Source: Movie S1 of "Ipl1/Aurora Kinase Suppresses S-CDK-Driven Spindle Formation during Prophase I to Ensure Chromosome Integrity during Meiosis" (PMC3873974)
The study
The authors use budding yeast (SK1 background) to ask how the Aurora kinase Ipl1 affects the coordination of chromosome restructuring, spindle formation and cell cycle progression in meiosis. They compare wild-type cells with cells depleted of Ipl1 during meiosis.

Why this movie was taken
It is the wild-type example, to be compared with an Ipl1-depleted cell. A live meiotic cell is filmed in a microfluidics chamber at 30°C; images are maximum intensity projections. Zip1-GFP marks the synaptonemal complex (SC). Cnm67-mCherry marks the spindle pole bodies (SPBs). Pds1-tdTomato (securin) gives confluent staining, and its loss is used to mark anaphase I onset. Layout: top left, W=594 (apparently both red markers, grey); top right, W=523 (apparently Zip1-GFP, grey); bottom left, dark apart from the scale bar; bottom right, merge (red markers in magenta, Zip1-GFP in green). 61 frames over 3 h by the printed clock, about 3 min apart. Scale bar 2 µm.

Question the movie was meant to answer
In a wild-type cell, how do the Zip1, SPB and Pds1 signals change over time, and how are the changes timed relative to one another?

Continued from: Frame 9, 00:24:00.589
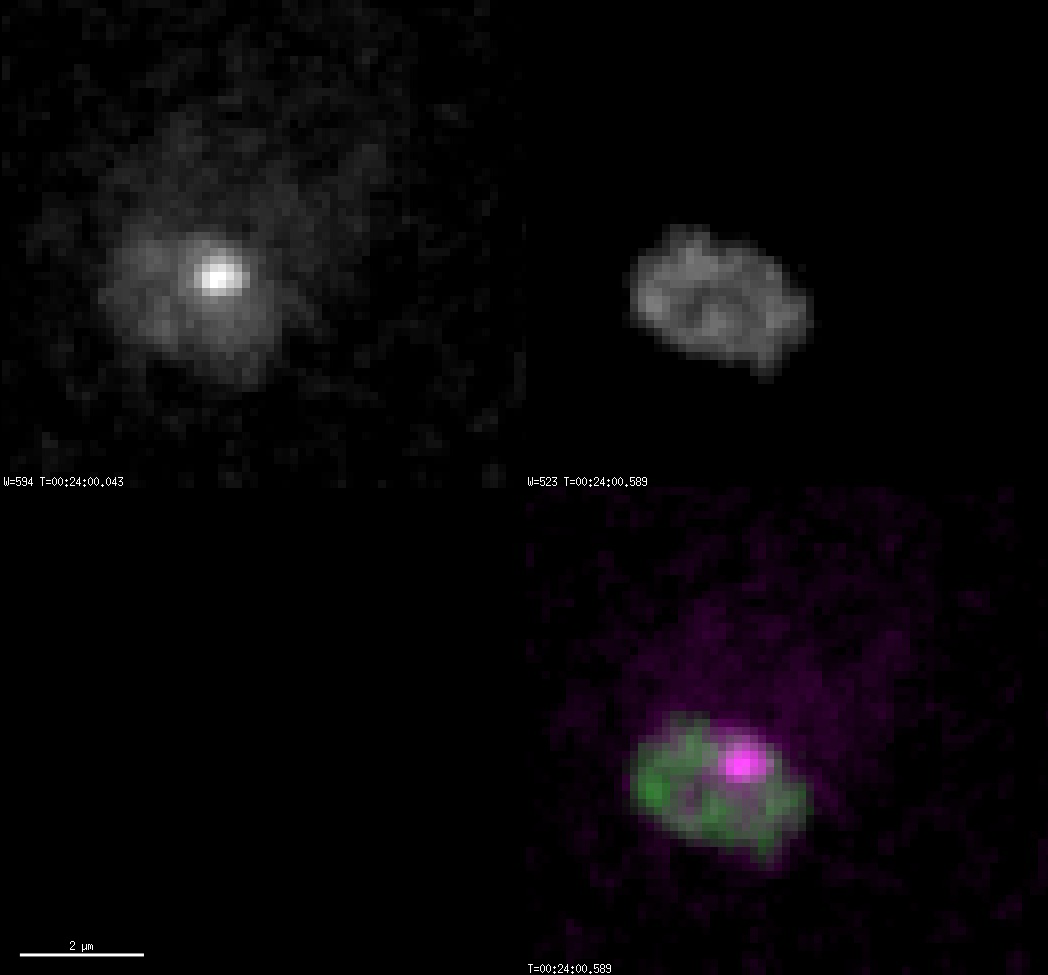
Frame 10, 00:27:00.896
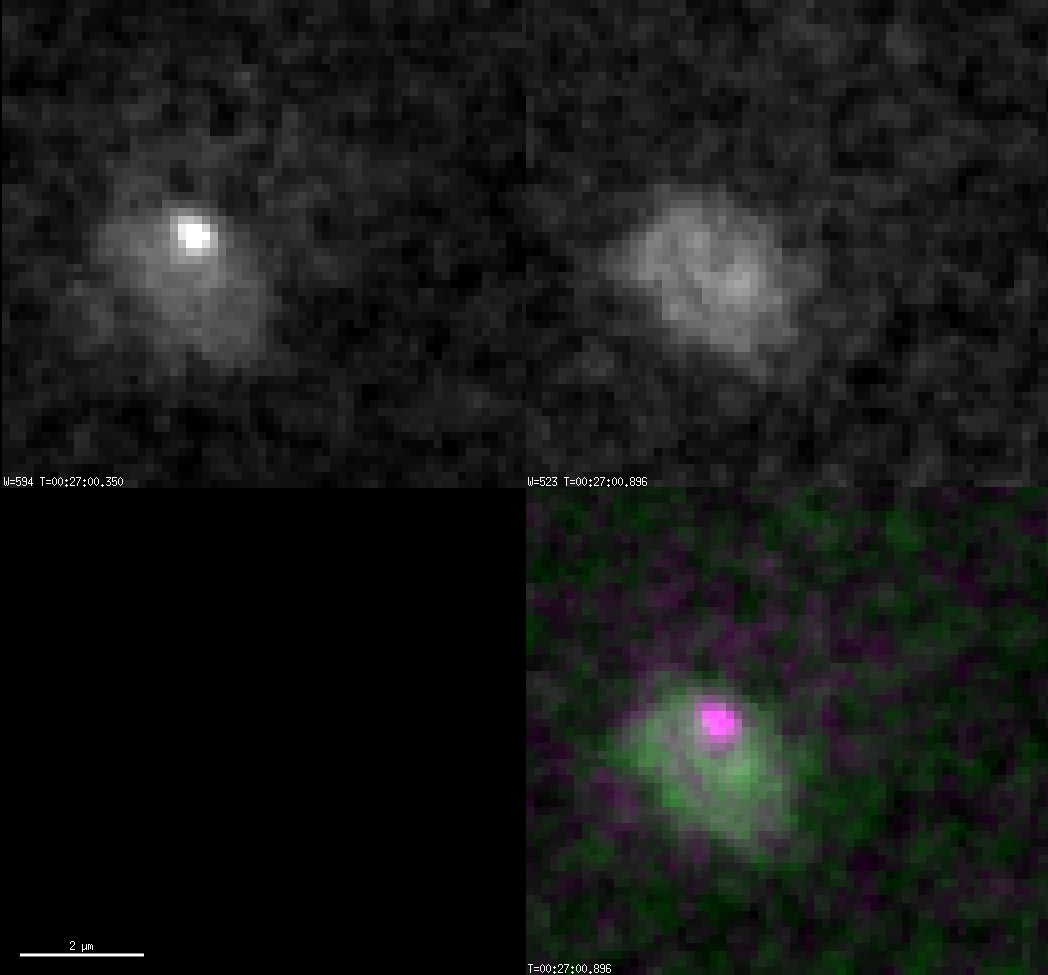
The SCs have now largely come apart, so this cell has very probably left pachytene, but most of the loss of Zip1 itself has yet to happen. The outlined segments of 24 min have given way to a smooth, soft-edged haze with a few blurred patches, spread over a larger area of about 5 µm² that now matches the nuclear red signal. Zip1 still stands well clear of its background, at best moderately weaker than three minutes ago; the visible background comes from a raised black level in both panels. The Cnm67 focus remains sharp, which argues against simple defocus. Zip1 has probably moved from the chromosomes into the nucleoplasm ahead of its destruction. In other work, final SC disassembly in yeast is accompanied by Zip1 degradation (PMC9939684). This supports the fading at 21–24 min as the start of disassembly.

The SPBs are still one compact focus, displaced about 0.8 µm toward the nuclear edge, so SC loss precedes any visible spindle-pole separation.

Diffuse red signal holds the somewhat higher nuclear level reached at 21 min while Zip1 has weakened, so bleed-through is unlikely and nuclear Pds1 is more credible.

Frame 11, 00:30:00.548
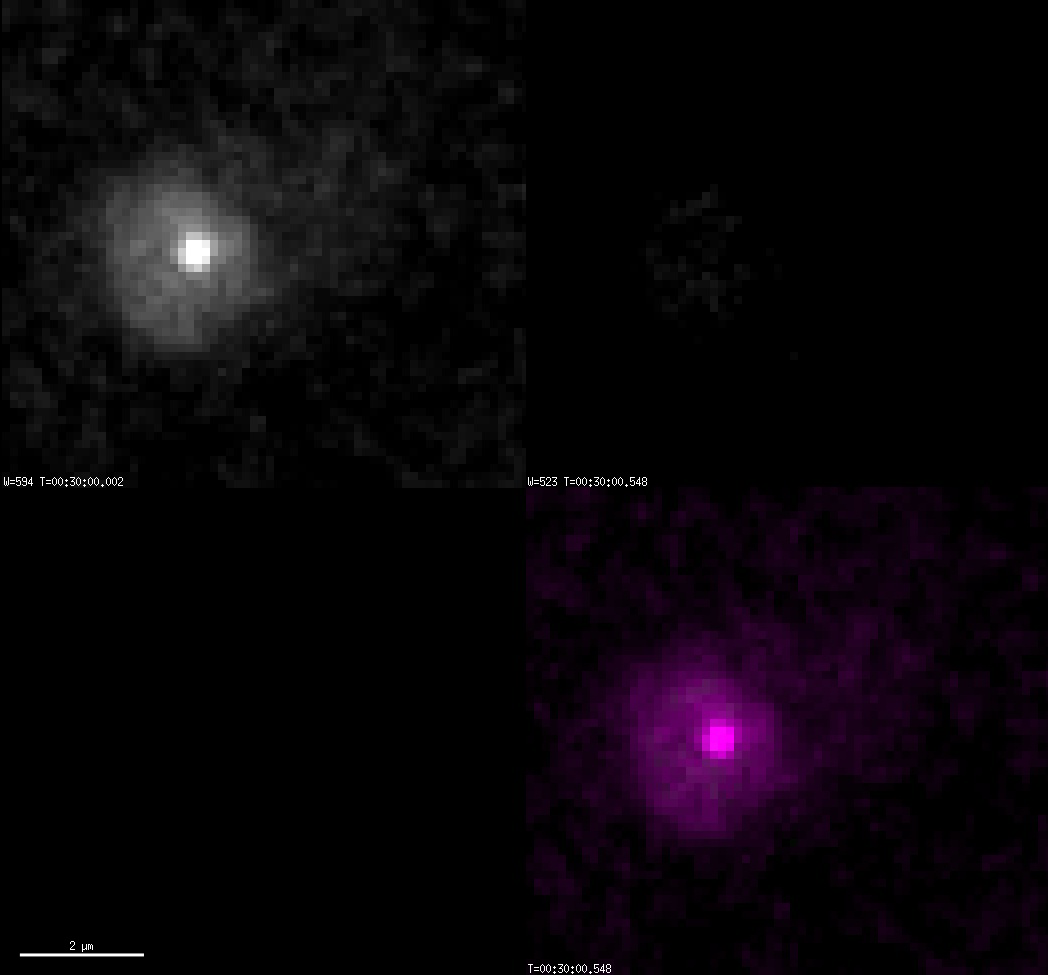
The nucleus now loses most of its remaining Zip1 while keeping securin. Zip1 shows only as faint grains over the nucleus, with no strands or bright blocks, after standing clearly above background three minutes ago. The black level has also dropped and clips the cytoplasm, so the size of this step is uncertain, but it fits rapid degradation of Zip1 already released from the chromosomes.

Diffuse red signal fills a rounder nucleus about 2.5 to 3 µm across and is clearly stronger than the cytoplasm. With Zip1 so weak, bleed-through cannot explain it, so this is the clearest evidence so far of nuclear Pds1. It is not a sudden appearance: nuclear contrast is about what it was at 21 min, which places the modest rise alongside early SC loss. Securin present at this stage would keep separase inhibited, so arm cohesin probably still holds the homologues together after the SC is gone.

The SPBs remain a single compact focus, shifted only about 0.3 µm and overlying the nucleus. SC loss and the Pds1 rise therefore both precede any resolvable SPB separation.

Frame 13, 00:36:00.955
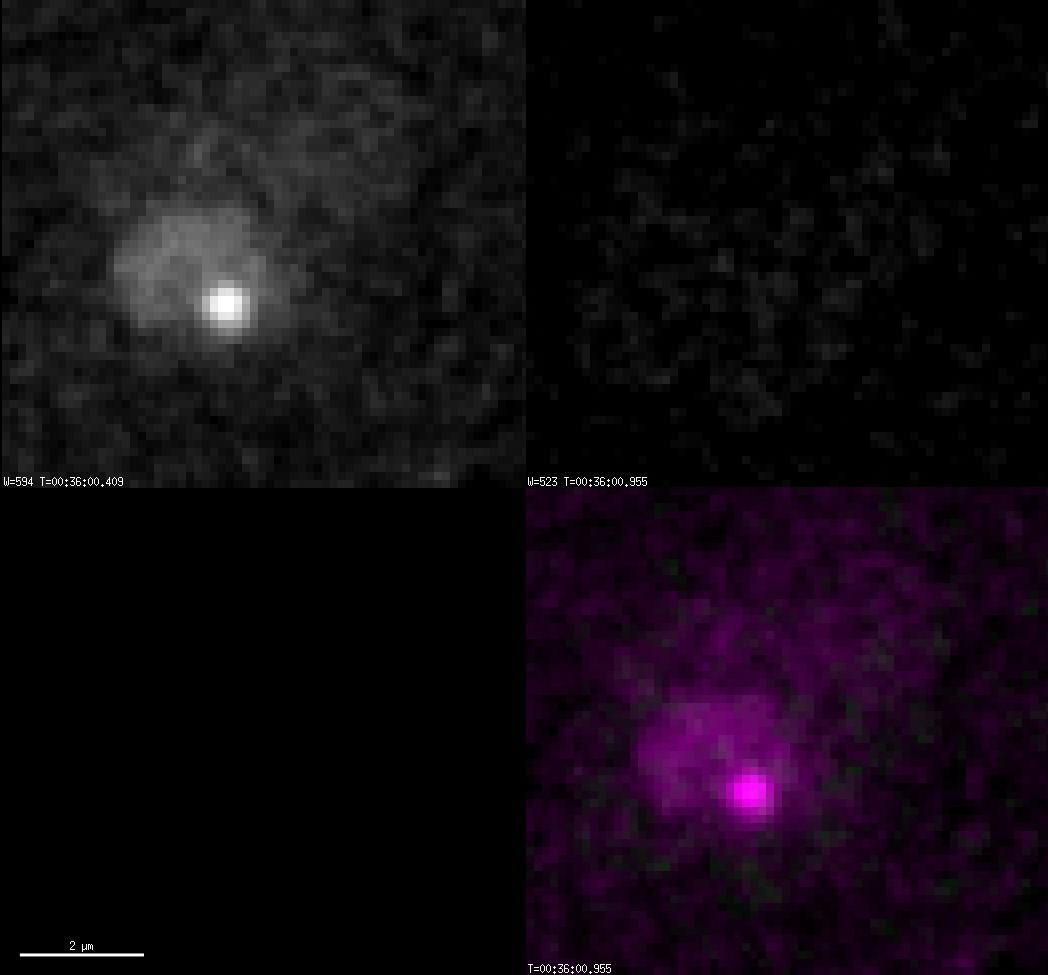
The cell has finished dismantling its SCs and appears to be in the gap between pachytene exit and spindle assembly, with securin still in the nucleus. At 33 min a few Zip1 grains still lay over the nucleus. By 36 min the display is bright enough to show grain across the whole cell, yet the nucleus no longer stands out, so little Zip1 remains there. Compared with 27 min, when the background was also visible, well over nine tenths of the nuclear Zip1 excess has gone, so the loss is not just a darker display.

Nuclear red signal stays above the cytoplasm in both frames without any Zip1 to bleed through, which supports Pds1 being present and separase inhibited. Its contrast is roughly level from 30 to 36 min, so no continuing rise is seen.

The Cnm67 focus has moved about 1 µm since 30 min, to the edge of a nucleus of roughly unchanged size, probably through rotation. It remains one compact spot, so SPB separation still lags the loss of SC strands, by at least 9 min since 27 min, and the main fall in Zip1 by several minutes.

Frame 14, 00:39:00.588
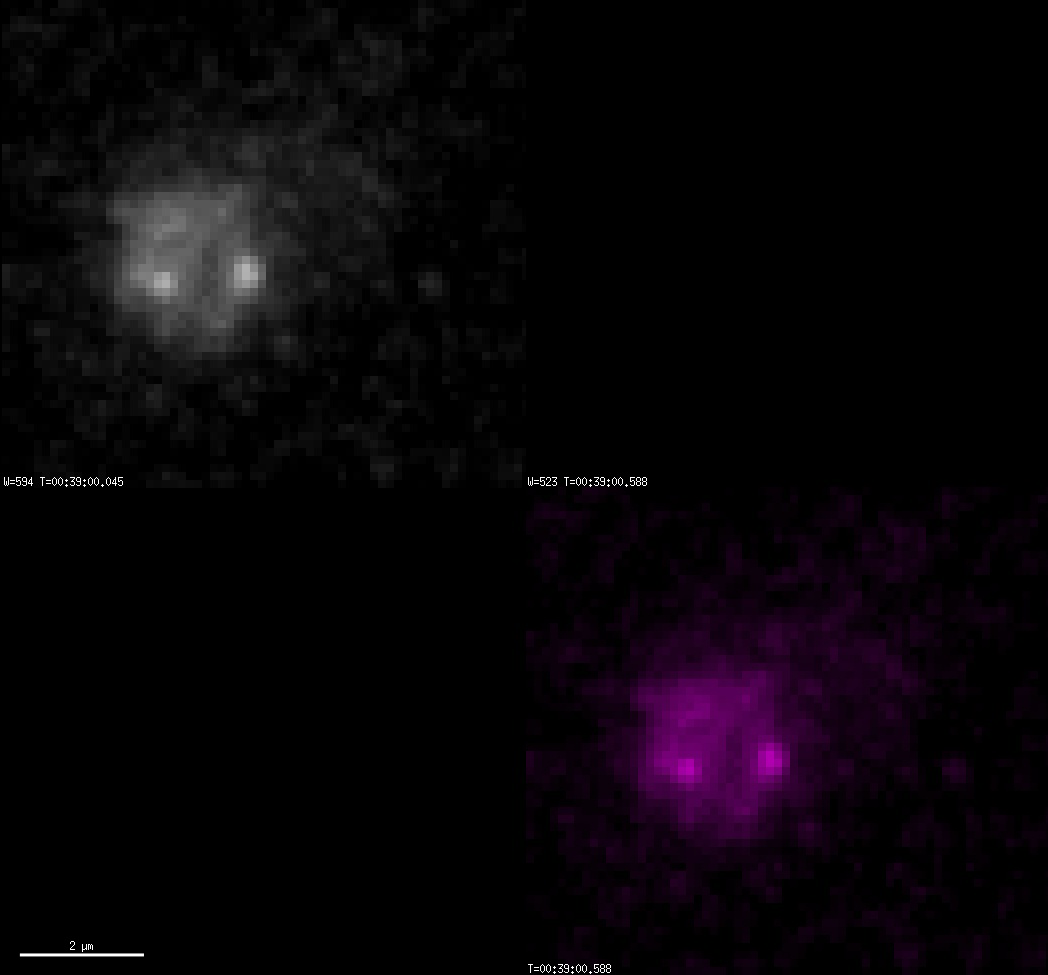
The SPBs have separated, so the cell has very probably begun building its meiosis I spindle. Two Cnm67 foci about 1.4 µm apart in projection replace the single bright one, and each is dimmer than it was. This fits one duplicated pair splitting and sharing its signal, supporting the side-by-side reading of the earlier focus. The step is quick: no separation could be resolved three minutes ago. In other work, CDK with Clb cyclins triggers it, and kinesin-5 motors (Cin8, Kip1) push the poles apart by sliding antiparallel microtubules. Microtubules are unlabelled here, so the spindle itself is inferred.

Pds1 still fills the nucleus, about 2.7 µm across, at about the same contrast as before. With securin present, this is spindle assembly, not anaphase I.

No Zip1 is visible, although its panel is now too dark to reveal a faint remnant. SPB separation thus falls 9–12 min after the SC strands were lost and within about 12 min of the main fall in Zip1, and securin was already nuclear beforehand.

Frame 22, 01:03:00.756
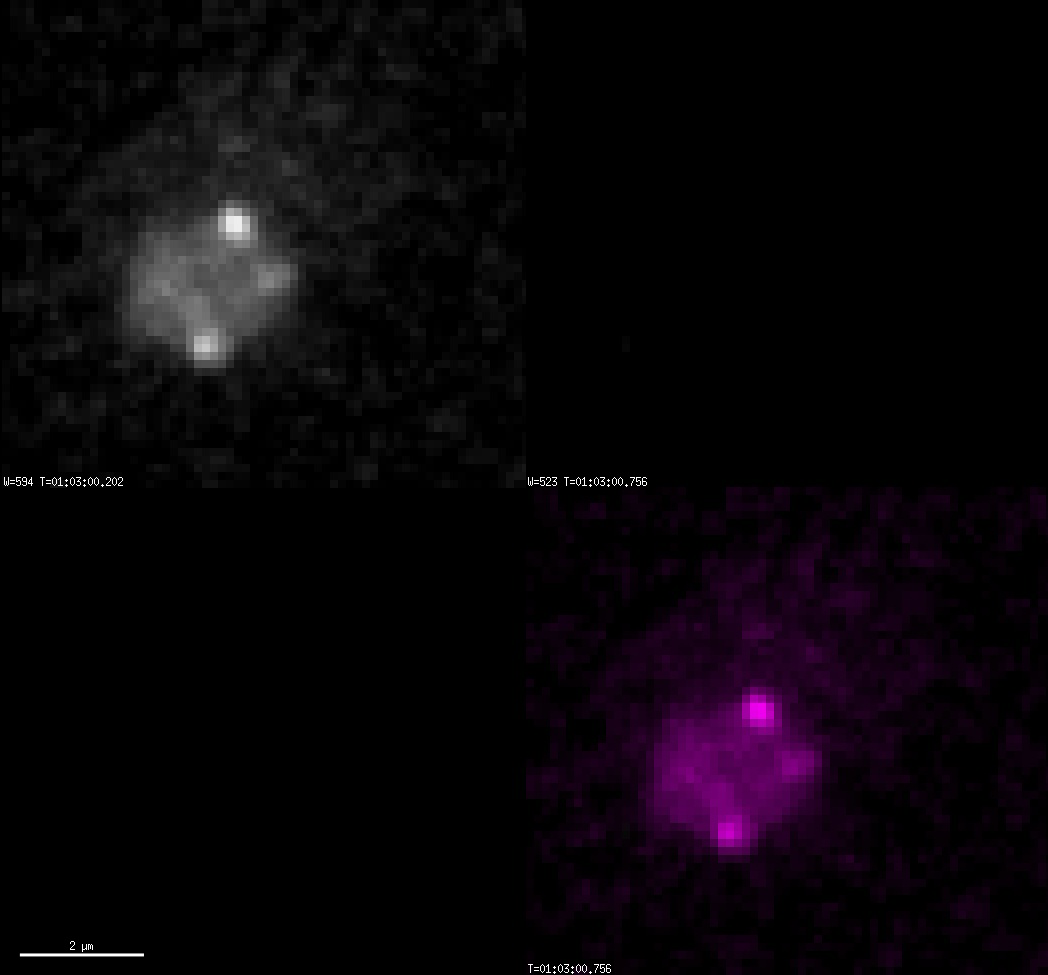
The cell is lengthening its meiosis I spindle while keeping its securin, so it has probably reached prometaphase or metaphase I but not anaphase. The SPBs stay about 1.0–1.5 µm apart from 39 to 54 min, then lie about 2.1 µm apart at 60 and 63 min, at opposite edges of the nucleus. The 1.0 µm dip at 51 min is probably spindle tilt, which projection foreshortens, but the longer spacing holds in two frames despite a changed axis, so it is probably real growth. The pole axis keeps swinging, suggesting that the spindle is not yet stably oriented.

Pds1 still fills a nucleus about 2.7 µm across, implying that separase remains inhibited 24 min after the SPBs separated. In other work, Ipl1 uses this period to release incorrect kinetochore attachments so that homologues can biorient; kinetochores are not labelled here. A weak third spot at the nuclear edge is unexplained, perhaps locally concentrated Pds1. No Zip1 returns.

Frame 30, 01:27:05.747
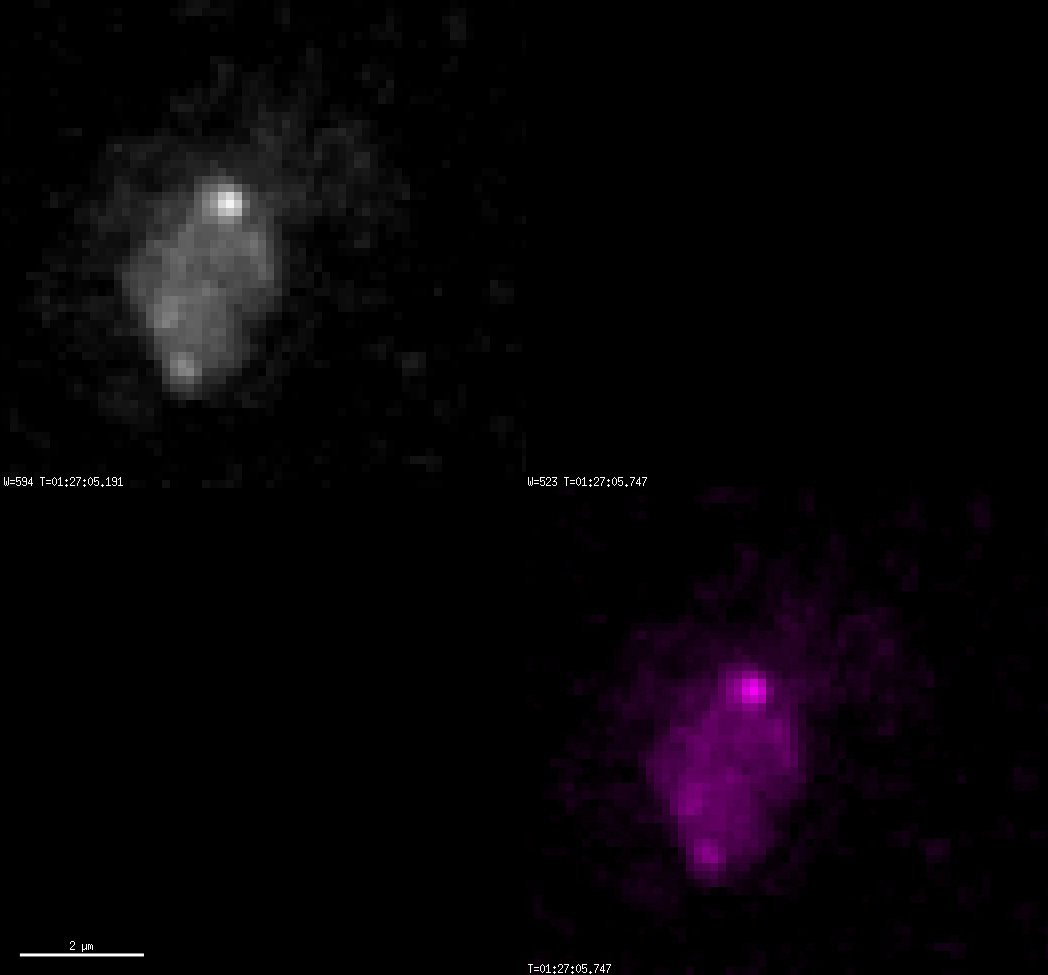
The cell has probably reached metaphase I: its spindle has lengthened, then held its length with securin still present. The SPBs move steadily from 2.0 µm apart at 63 min to about 2.9 µm at 78 min, then stay at 2.7–2.9 µm through 87 min. This slow growth followed by a plateau fits outward sliding forces coming into balance with kinetochores pulling on homologues still linked by chiasmata and arm cohesin, though neither is labelled.

The pole axis now varies by only about 20°, so the earlier swinging has largely settled. The Pds1-filled nucleus goes from nearly round to an oval stretched between the poles, probably because the spindle pushes on an envelope that stays intact in yeast.

Pds1 remains clearly nuclear 48 min after SPB separation, so anaphase I has not begun. The third spot vanished by 66 min, making an extra SPB unlikely. One SPB is consistently dimmer, through depth or unequal Cnm67. Zip1 does not return.

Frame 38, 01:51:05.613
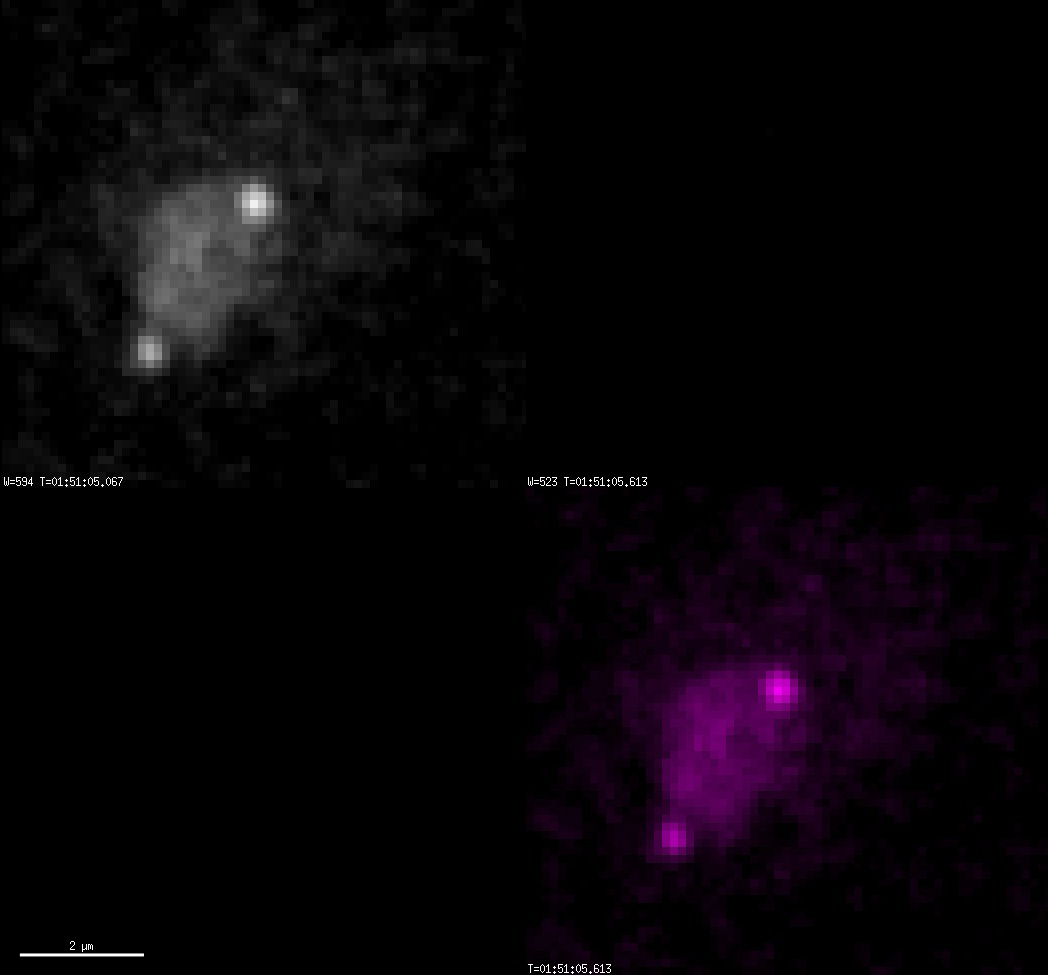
The cell is still holding in metaphase I, with a possible first hint of securin loss at 111 min. Pole-to-pole distance stays within about 2.2–3.0 µm, with the 96 min dip probably due to tilt, so there is no anaphase elongation. Pds1 remains nuclear 72 min after SPB separation, but the nucleus-to-cytoplasm contrast weakens between 108 and 111 min. Display scaling or focus could do this; if it continues, it would mean APC/C-Cdc20 has begun destroying Pds1.

The spindle is not as settled as I suggested: its axis turns about 30° between 90 and 96 min, then partly swings back. The Pds1-filled nucleus becomes notched, with one SPB at a protruding corner, fitting a spindle that pushes on, or is pulled through, the intact envelope.

The usually dimmer SPB becomes the brighter at 102 and 108 min, so depth explains the difference better than unequal Cnm67. At 108 min the Zip1 display is raised to noise, yet no organised nuclear Zip1 appears, confirming that no SC has re-formed.

